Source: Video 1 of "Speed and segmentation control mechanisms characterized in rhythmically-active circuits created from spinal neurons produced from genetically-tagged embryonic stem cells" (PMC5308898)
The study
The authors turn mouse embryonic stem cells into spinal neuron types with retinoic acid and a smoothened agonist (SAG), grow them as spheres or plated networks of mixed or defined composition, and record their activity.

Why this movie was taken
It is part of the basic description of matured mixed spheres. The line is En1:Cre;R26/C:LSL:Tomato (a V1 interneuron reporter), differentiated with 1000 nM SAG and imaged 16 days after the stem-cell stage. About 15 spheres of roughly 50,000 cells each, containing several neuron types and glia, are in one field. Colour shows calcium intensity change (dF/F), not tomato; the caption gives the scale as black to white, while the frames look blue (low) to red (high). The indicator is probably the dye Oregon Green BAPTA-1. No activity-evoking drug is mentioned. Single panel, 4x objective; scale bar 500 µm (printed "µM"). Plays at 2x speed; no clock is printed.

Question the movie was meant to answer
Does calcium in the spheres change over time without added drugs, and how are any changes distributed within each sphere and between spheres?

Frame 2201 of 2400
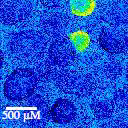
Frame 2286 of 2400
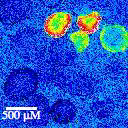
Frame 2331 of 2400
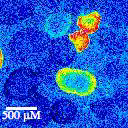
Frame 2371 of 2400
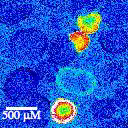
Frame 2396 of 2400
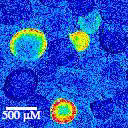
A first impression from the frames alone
Second long-silent sphere ignites beside the first late starter and also stays active unusually long. The sphere above the wedge shows no earlier burst, then goes off scale near 2249 and is still active at 2371, over 100 frames. The two latest starters in the field touch each other, and both have prolonged activity. Inference: a local change may be spreading, such as new functional axon contacts, loss of inhibition, accumulated potassium or transmitter, or local light or dye damage. It starts about 4 frames before a wedge surge, so simple driving by the wedge is not shown.

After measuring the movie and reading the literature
A long-silent sphere fires one long burst
One ball of spinal neurons stayed silent for almost the whole movie, then fired a single fairly long burst and fell silent again; the only other sphere to start so late touches it in the image, but nothing measured shows that one switched on the other.

Whether one sphere switched on the other cannot be settled here: no cut, no stimulation, no second field of spheres, and only one burst in the sphere concerned. The tests that could be run do not support it.

What is seen. Each sphere is a separate spinal network that fires whole-sphere calcium bursts. Of 22 outlined spheres, two start far later than the rest: the wedge at frame 1909 and the sphere above it at 2249; the next starts at 989. The upper sphere shows no earlier burst under six different outlines. Its burst lasts 136 frames. That is long but not unique, as 6 of 96 other bursts last at least 130. It ends before the file does, nearly back at its earlier level by 2397. The wedge, by contrast, surges repeatedly to the end, so the two do not share one kind of prolonged activity.

Tests of transmission. None of 11 earlier wedge surges raised the upper sphere, nor did 7 bursts of the abutting sphere above recruit it. When it fired, near and far sides rose in the same sampled frame; a front faster than four frames would be missed. The wedge surged within four frames afterwards, which a random moment matches 19% of the time, and the traces correlate no better than surrogates.

Results against my reading. The silence is not ordinary for this field. The longest gap in the other 20 spheres is 1036 frames, and with their regularity two spheres silent past 1909 would have probability 4e-5; only with random firing does it become 23%. So the two are real outliers, and they abut, as 15 of 231 pairs do. Abutting spheres also coincide more than expected at the tightest window (4 against 0.83, p=0.005), though not at wider ones. I have lowered my confidence accordingly.

The best remaining account, inferred, is a rarely firing minority. The paper reports low rates, 0.004 bursts per second in week 2 and about 0.02-0.045 at 15-17 days, and plots a long silence before a first burst. A shared cause such as composition, loading or damage is untested.

Nearest published work: the source paper for sparse bursting (PMC5308898), and joined cerebral organoids for coupling between tissues (PMC11006899). What is left is one described but unexplained pair. Videos 2 and 3 show plated networks and cannot test it. I claim nothing beyond this one pair and score it low.

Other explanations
1. Slow local spread from wedge to upper sphere (contacts, loss of inhibition, potassium, transmitter): about 12%. For: adjacency; order; both outliers; rises at 2325/2329 and 2361. Against: 0 of 11 earlier wedge surges recruited it over about 340 frames; 0 of 7 'top' bursts and 0 of 3 TR bursts recruited it although both abut it (small rises of 0.08-0.40 there may be scattered light); onset shows no front; it ends rather than cycling. Pair correlation after 2265 peaks at 0.39, no better than surrogates (36% of 33 segments, 18% of 28 shifts as high); weak, 34 points.
2. Upper sphere triggers or resets the wedge: about 5%. A random moment precedes a wedge surge by at most 4 frames 19% of the time (8 frames, 34%); the surge came at a usual 28-frame interval.
3. Shared cause in that corner (both spheres depth-shadowed, damaged, poorly loaded or differently composed): about 13%, untested. A single recovery to near baseline argues against lasting damage.
4. Field-wide disturbance: about 5%. Onsets cluster at 1972-2032 (10 spheres in 60 frames, shuffled mean 7.1, p=0.007, post hoc) and non-abutting pairs coincide slightly more than shuffled (63 against 47.8, p=0.03), but the upper sphere is not in that cluster.
5. Scattered light: excluded as the source (leak slope 0.04; burst above 5 units).
GENERAL COUPLING of abutting spheres, mixed: at a 4-frame window 4 coincidences against 0.83 expected (p=0.005; without this sphere 3 against 0.76, p=0.035); not significant at 8, 12, 24 or 40 frames (p=0.06-0.25). Five windows were tried, counts are tiny, and overlap can leak light. It goes against independence and is unresolved.
6. Long silence giving a long burst: rho 0.40 across 58 bursts, but 0.12 within spheres (p=0.26); not established.

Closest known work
PMC5308898 (source; opened): same preparation; low rates and a trace with a long silence before its first burst. What is left as new: two abutting spheres in one field that are both silence outliers, described but unexplained.
PMC11006899 (opened, passages): cerebral organoids joined by axons develop synchronised bursts over weeks; directly fused ones pass signals more slowly. Differs: human cortical, electrodes, proven connections; coupling is not shown here.
PMC11880574 (opened, passages): neural spheroids connect by tracts and synchronise after electrical training. Differs: trained, electrical.
PMC6491690, PMC5802926 (abstract openings only): synchronous human neural aggregates; repeated superbursts in hippocampal cultures (relevant to the wedge).

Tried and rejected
Scattered light as the source; a visible front from the contact; cycle locking of the pair (not above surrogates); wedge surges raising the upper sphere (0 of 11); long burst explained by long silence (not within spheres); repetition in Videos 2 and 3 (no spheres). My own earlier claim that one or two such silent spheres in 22 are expected is withdrawn: true only for random or very low-rate firing, not for the regularity of the other spheres. The automatic detector merges wedge cycles, so surges were taken from upstrokes. Checks.

